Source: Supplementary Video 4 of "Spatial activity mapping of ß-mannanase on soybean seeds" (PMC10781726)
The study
The authors develop a fluorescence method to map where ß-mannanase, a feed enzyme that cuts mannan polysaccharides, acts on soybean seeds and soybean meal. Existing reducing ends of polysaccharides are first chemically reduced with sodium borohydride so they cannot bind the dye. Each cut by the enzyme makes a new reducing end, which can bind an aminooxy dye covalently.

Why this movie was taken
It is an in-situ time-lapse at a low enzyme dose. Milled, defatted, chemically reduced soybean meal fragments lie in water with 80 ppm ß-mannanase, 100 ppm CF633 aminooxy dye (red) and 1000 ppm aniline as catalyst, at room temperature and neutral pH. Unbound dye is not washed out, so the surrounding liquid also fluoresces. Single confocal panel, xyt scan; field of view 620 x 620 µm, about 2 h in 75 frames (about 1.6 min per frame if evenly spaced). No clock or scale bar is visible in the two frames seen; whether the first frame precedes enzyme addition is not certain.

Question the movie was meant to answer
Does dye labelling of the meal fragments change over time with the enzyme present, and if so, when and where?

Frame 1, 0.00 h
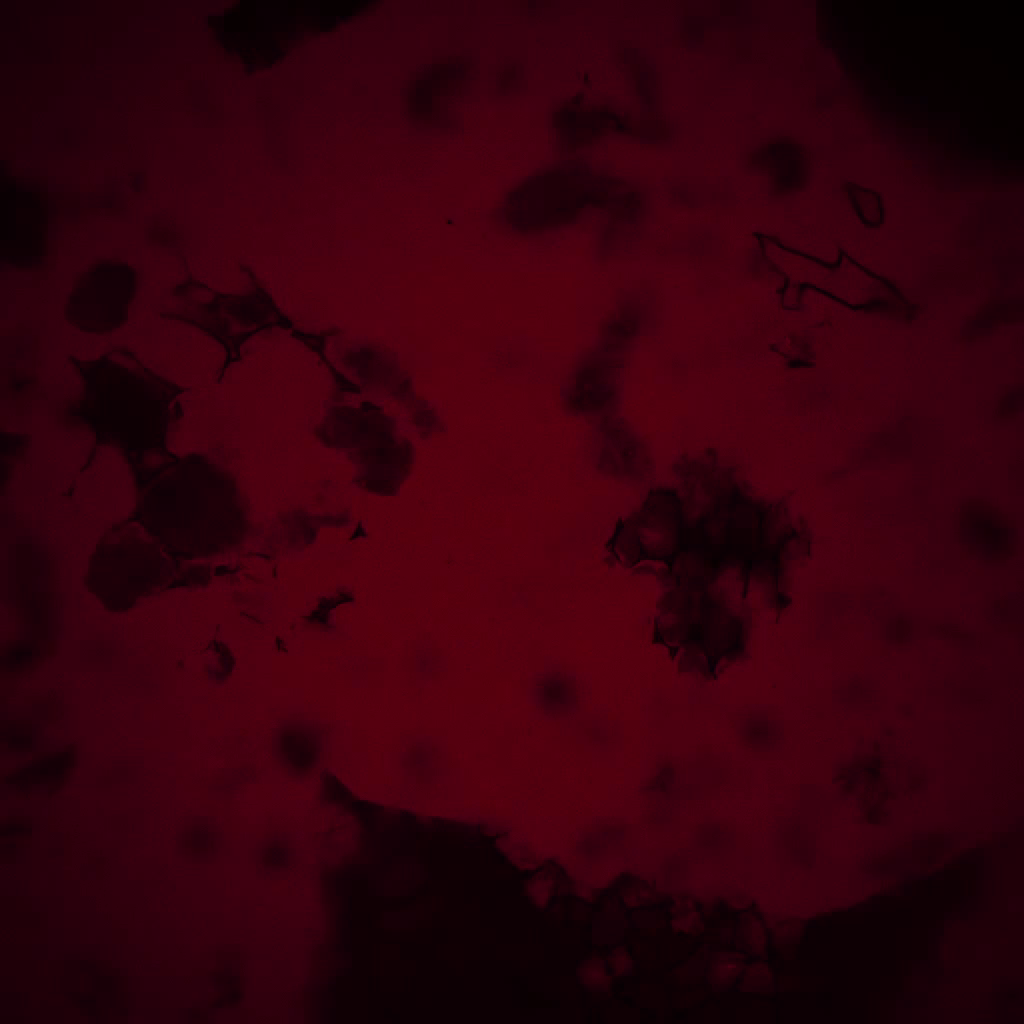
These are dead, milled pieces of soybean, so what acts here is an enzyme on plant cell wall, not living cells. Soybean walls combine cellulose, pectins and hemicelluloses. Mannans are a minor part, known from other work to be richer in the hull and endosperm than in the cotyledon. ß-Mannanase cuts within the ß-1,4-mannan backbone, and each cut exposes a reducing end whose open-chain aldehyde can form a stable oxime with the aminooxy dye. Aniline speeds this reaction, which is otherwise slow at neutral pH. At these dye and aniline doses the authors' unreduced meal stains within a minute. Because borohydride has already capped the old ends here, new label should mainly report cutting, probably with little chemical delay at accessible sites.

At the start, the walls hold little dye: thin wall outlines, torn wall remnants and compact clumps, probably cell contents rich in storage protein, are all darker than the free dye around them. Some opened cell compartments in the large lower fragment are brighter than their walls, so dye has probably entered them. One of them already holds a faint bright spot, still dimmer than the liquid, while the thick tissue pieces stay nearly black, through poor dye entry or light loss. This fits effective capping and little cutting so far, but label weaker than the bath would be hidden. Dark fragments therefore do not prove the enzyme is idle or absent.

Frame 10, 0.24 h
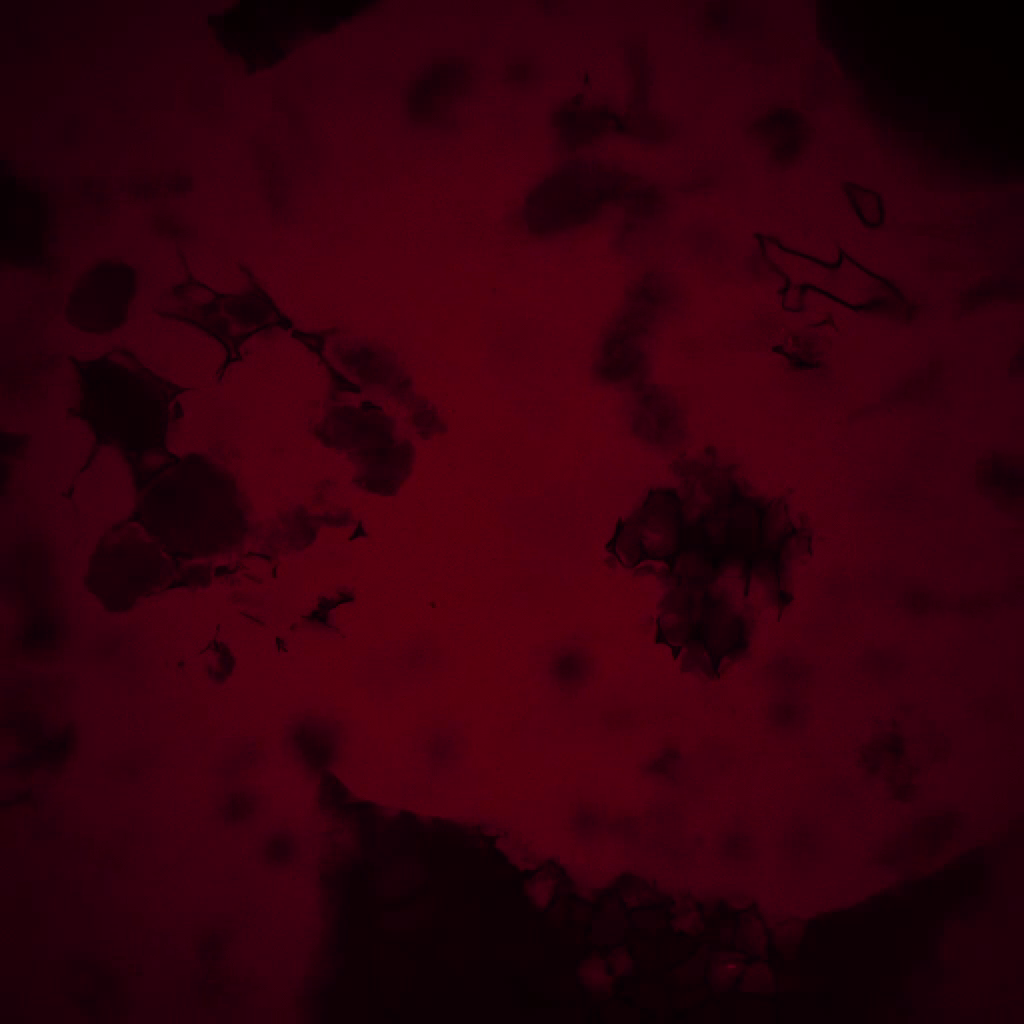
The fragments gain no visible wall label in this first quarter hour: the thin wall outlines, torn wall remnants and compact clumps all stay darker than the free dye. Their outlines also hold, so there is no visible wall breakdown, although mannan is probably too minor a component for its cutting to collapse a wall held by cellulose and pectin. One site does take up dye. The faint spot inside an opened compartment of the large lower fragment brightens by about a fifth while the liquid does not, reaching nearly the liquid's level. This is probably early binding, although dye entry or a small focus change could add to it.

Cutting may also have begun elsewhere without showing. Slow oxime chemistry is not a strong explanation, because the authors' unreduced meal, given the same dye and aniline, stains in walls and contents within a minute. Few cuts, little accessible mannan or poor enzyme access fit better. Short mannan pieces released by the enzyme could also diffuse away and carry their label into the liquid, where it would be lost in the background.

Blurred fragments outside the focal plane drift by roughly 5–25 µm while the focused pieces stay put, which suggests slow liquid flow past settled tissue rather than enzymatic release.

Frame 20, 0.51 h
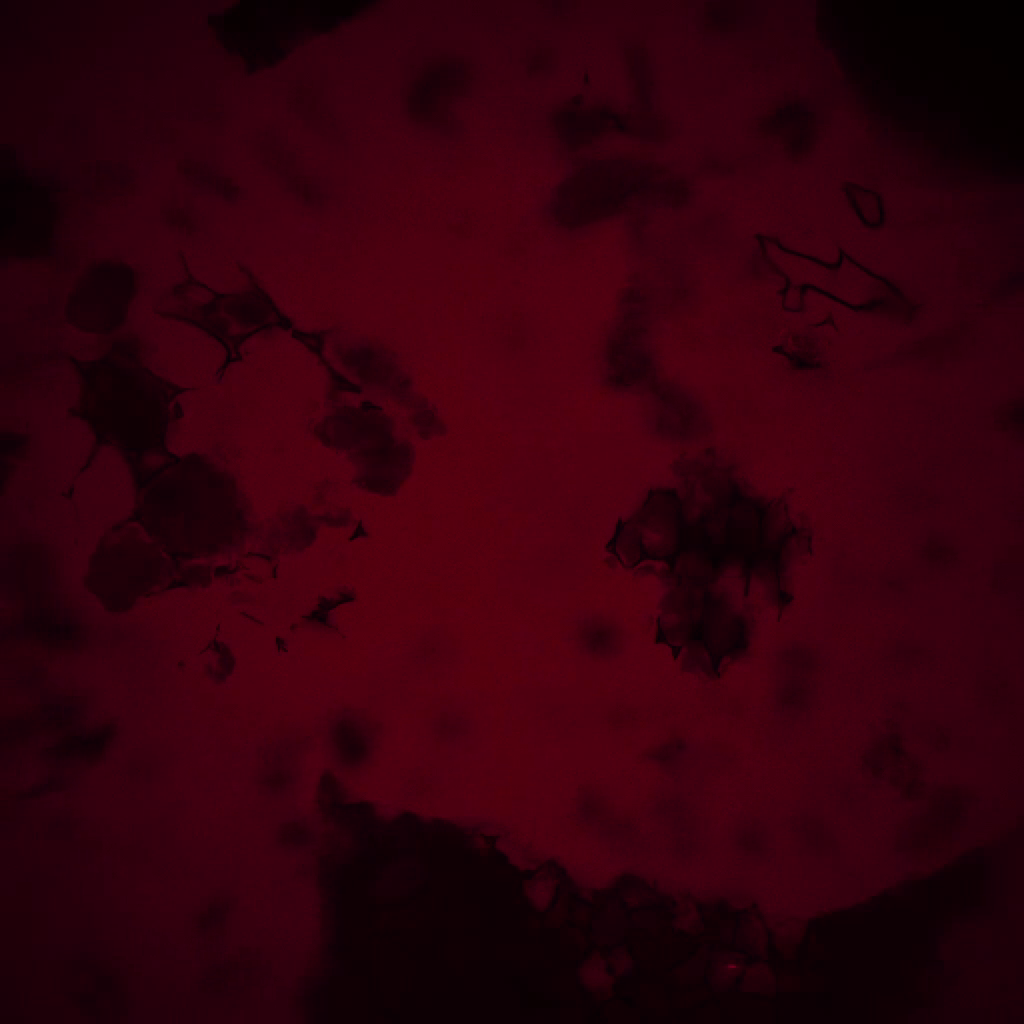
Dye is being held at one site after half an hour, while the thin walls still carry no visible label: the free wall outlines and torn remnants remain darker than the liquid and keep their shapes. Slow delivery through the liquid is now a weaker explanation for these exposed walls, because a protein the size of a mannanase should diffuse across a micrometre-thin wall within minutes, unless wall pores exclude it. Little accessible mannan, slow cutting, or loss of labelled short pieces remain likelier.

The labelled site is the small spot in one opened compartment of the large lower fragment. It has brightened steadily, by about half since the start, and now exceeds the free dye in the liquid, so a pocket of free dye alone cannot explain it. Early covalent label could, but so could dye held by residual protein, and a slow focus shift could contribute.

The out-of-focus fragments continue to drift, by roughly 10–25 µm, while the focused tissue stays put, so slow flow continues. The thick shoulder of the large lower fragment has spread outward by nearly 20 µm since the start, probably as it swells with water or settles through the focal plane.

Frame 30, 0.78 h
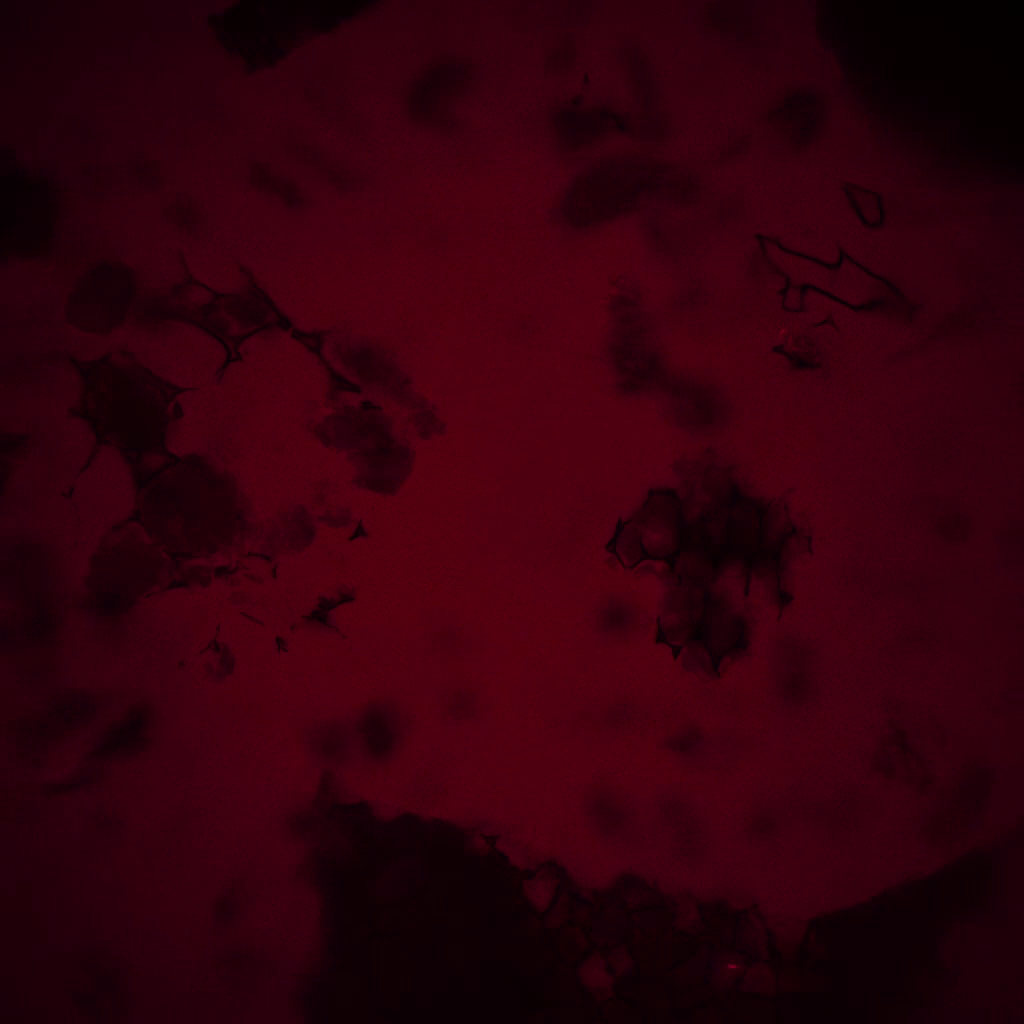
The walls still hold no visible label after about 47 minutes: the free wall outlines and multicellular clump remain darker than the free dye and keep their shapes. Any mannan cutting therefore still leaves too little bound dye to see across most of the tissue.

The spot inside the large lower fragment keeps its place and continues to brighten, now about a third above the liquid, which makes a passing focus shift less likely. Free dye would even out over a few micrometres within seconds, so this spot is probably dye held by the tissue. Mannan newly cut at a locally rich or accessible site could hold it, but so could residual protein. A fixed set of incompletely capped ends fits the continuing rise less well, because accessible ends in unreduced meal stain within a minute.

Small specks now also stand out on the torn remnant beside the free wall outlines, having risen above the liquid over the last ten minutes or so. They could still be a drifting particle, so they need to persist. The edge of one compact clump in the left tissue has begun to lighten locally too, barely above the liquid. Suspended fragments keep drifting past the settled tissue.

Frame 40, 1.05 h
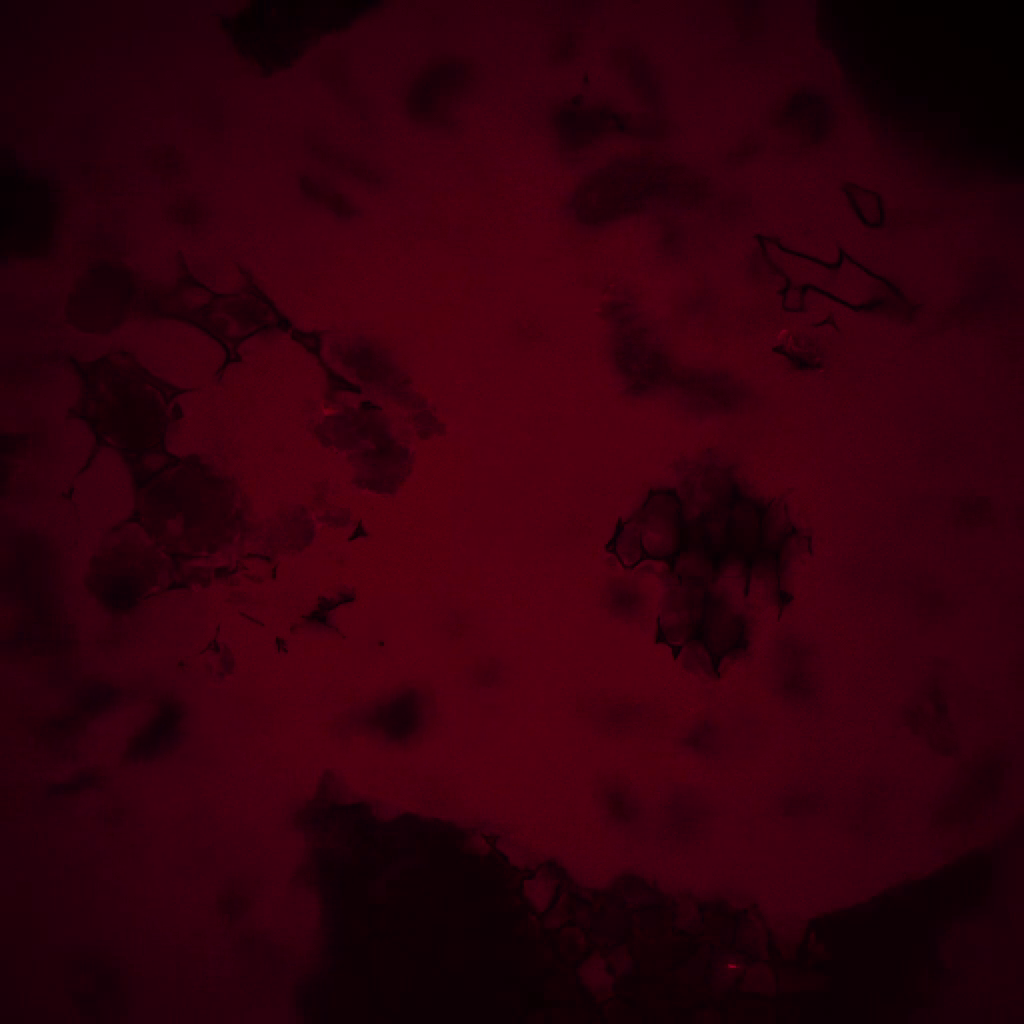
Label is still confined to a few small sites, but new ones have joined. A bright speck at the edge of the compact clump in the left tissue, barely detectable at 0.78 h, brightens steadily through this interval and now clearly exceeds the liquid. The clump itself has stayed put, and a gradual rise in one place fits newly bound dye better than a small particle settling there. Inside the neighbouring rounded clump, a compact angular body about 12 µm across has also gained signal. It is still dimmer than the liquid but stands out from the darker contents around it.

The spot inside the large lower fragment brightens further, to about one and a half times the liquid, and the specks on the small torn remnant persist in place. A drifting particle is now a weaker explanation for the remnant specks. Such isolated points could mark accessible mannan that the enzyme has cut, with labelled ends slowly accumulating, but protein-bound or aggregated dye would also give points, and only a no-enzyme control could separate these.

The thin walls and the multicellular clump remain darker than the free dye and keep their shapes, so there is no general wall labelling after an hour. Suspended fragments continue to drift past them.

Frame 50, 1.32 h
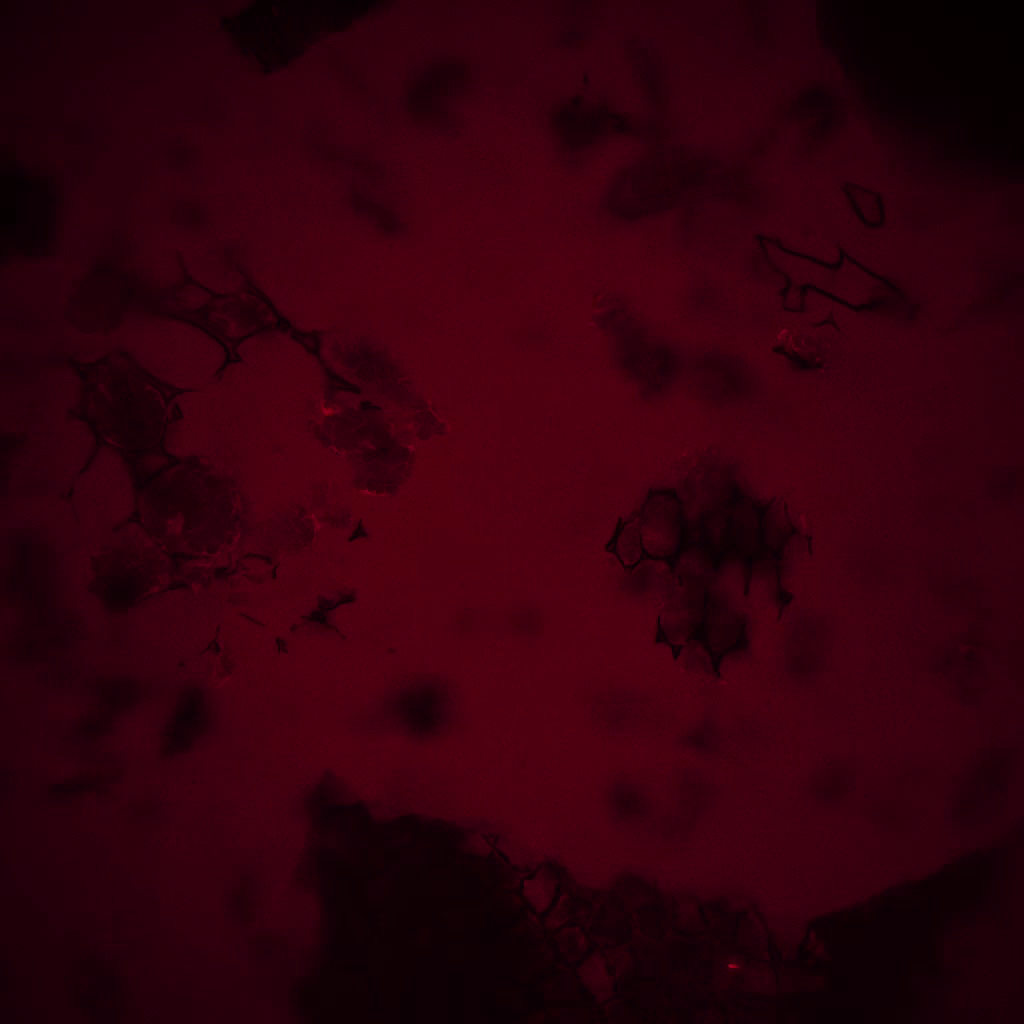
Dye is now building up at many sites rather than a few, chiefly on the surfaces of the compact clumps. In the left tissue, the speck at the clump edge has brightened to nearly twice the liquid and been joined by a broken, granular rim along that clump, with fainter grains on neighbouring clumps. The torn remnant beside the free wall outlines has also brightened slightly, and the first grains now stand out on the outer edge of the multicellular clump. The brightest of these sites exceed the surrounding liquid, so free dye alone cannot explain them, and their gradual, multi-site rise makes a settling particle a weaker explanation for the clump speck.

Surface-first labelling would fit a mannanase cutting exposed mannan and adding new dye-binding ends over time. However, the clumps are probably protein-rich, and gradual dye binding to protein, or dye aggregation there, could look the same. A refresh of the video compression just after 1.05 h sharpens fine detail, so the exact onset of faint grains is uncertain, but they keep brightening afterwards.

The thin walls still remain darker than the bath and hold their shapes, so any labelling is selective. The spot inside the large lower fragment continues to brighten.

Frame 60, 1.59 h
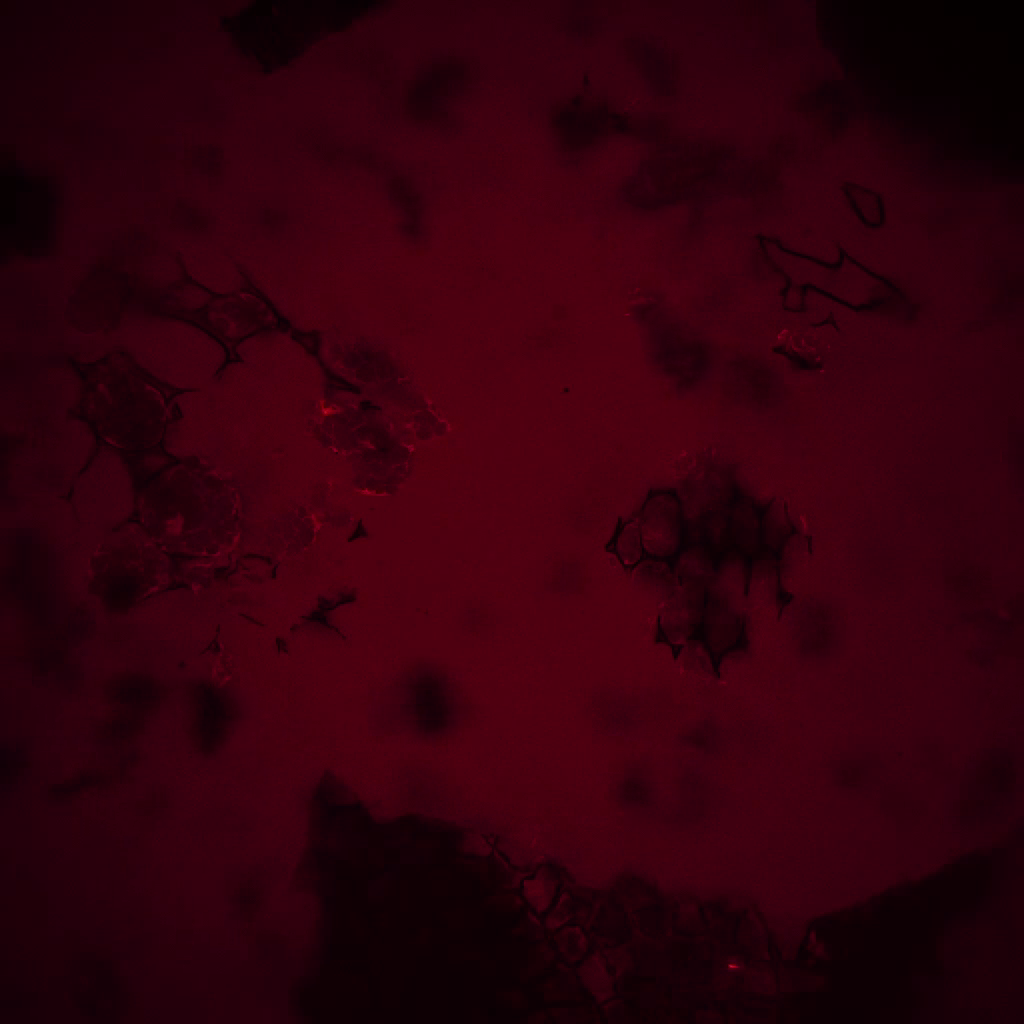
Bound dye continues to build up gradually on the granular clumps. The rims and grains of the clumps in the left tissue are brighter and more continuous than at 1.32 h, and their label now forms a thin network around darker, rounded granules, which are probably protein bodies. The torn remnant keeps its label. Nearby wall outlines stay about equally sharp, so a focus shift alone is an unlikely cause. On the multicellular clump, the grain on the outer edge brightens and fainter grains now stand out along the upper margin.

One suspended fragment carries bright grains at its tip, and they travel about 20 µm with it. This supports dye held by the tissue rather than local dye in the liquid, although it does not prove a covalent bond.

The thin walls remain darker than the bath and intact. Continued cutting of accessible mannan, each cut adding an end for the dye, could explain this steady, selective rise. However, the preference for probably protein-rich contents over exposed walls keeps dye binding to protein a serious alternative. The spot in the large lower fragment also brightens further, to about twice the liquid, so it is still gaining dye.

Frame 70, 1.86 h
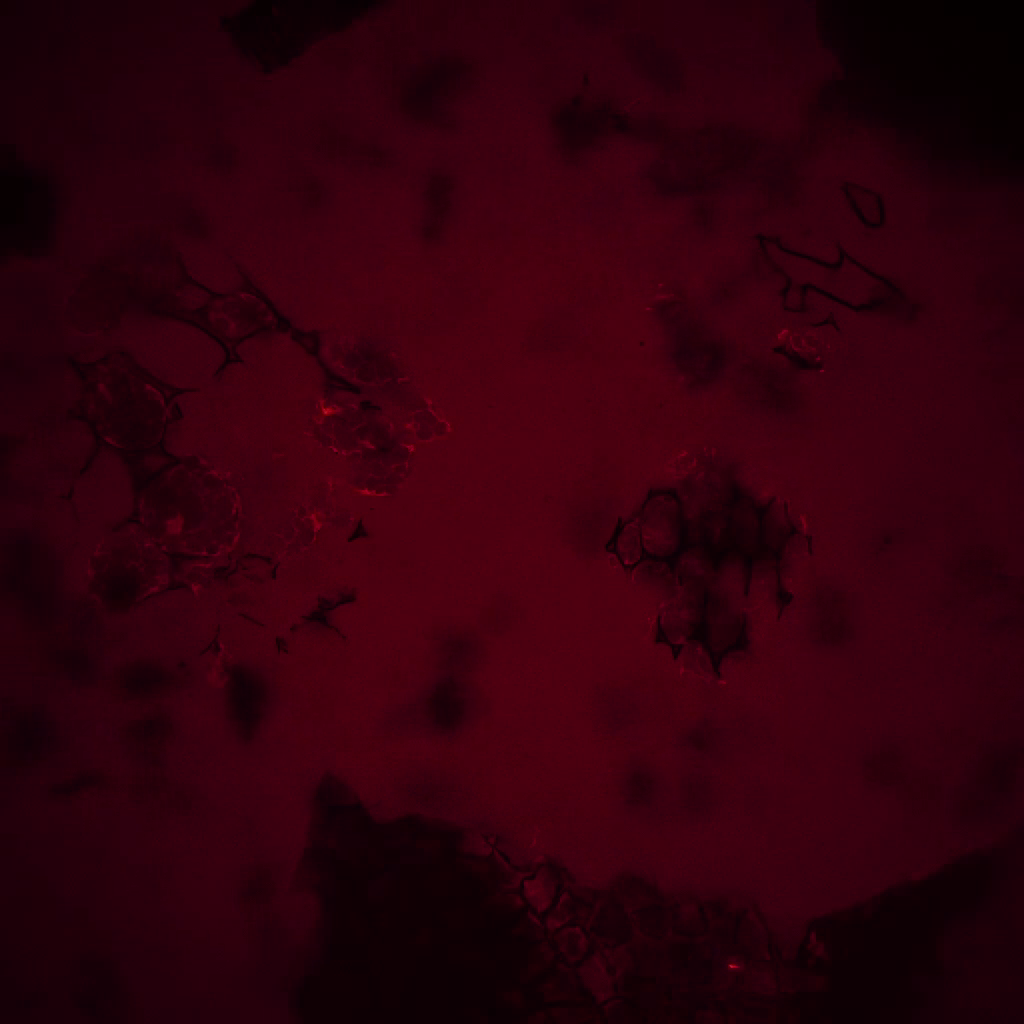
Dye is still being bound, but the gain is slowing at the sites labelled first. The brightest clump sites and the spot in the large lower fragment gain only about 3–5% in this interval, against roughly 10–17% in the one before, while fainter sites such as the upper margin of the multicellular clump gain more. On the clumps in the left tissue, grains join more fully into the thin network along the rims and between the darker granules. In intact soybean cotyledon cells, lipid bodies fill the cytoplasm around the protein storage vacuoles (PMC8999119), so in this defatted meal the label probably lies in residual cytoplasm or at granule surfaces. The enzyme could be cutting exposed mannan on wall residue there, but dye binding to the outer protein would give the same pattern.

The torn remnant brightens slightly, the multicellular clump gains clearer grains at its upper margin and lowest tip, and bright strands now line some opened compartments of the large lower fragment, so labelling is spreading among exposed surfaces. The liquid dims by about 8% meanwhile, so a general rise in dye signal cannot explain this, although the dimming may hide part of the gain. The drifting fragment again carries its grains along, roughly 12 µm this time.

The thin walls remain intact and darker than the bath, so nearly two hours of exposure has not produced general wall labelling. The selectivity is clear, but its dependence on mannanase is not shown here.

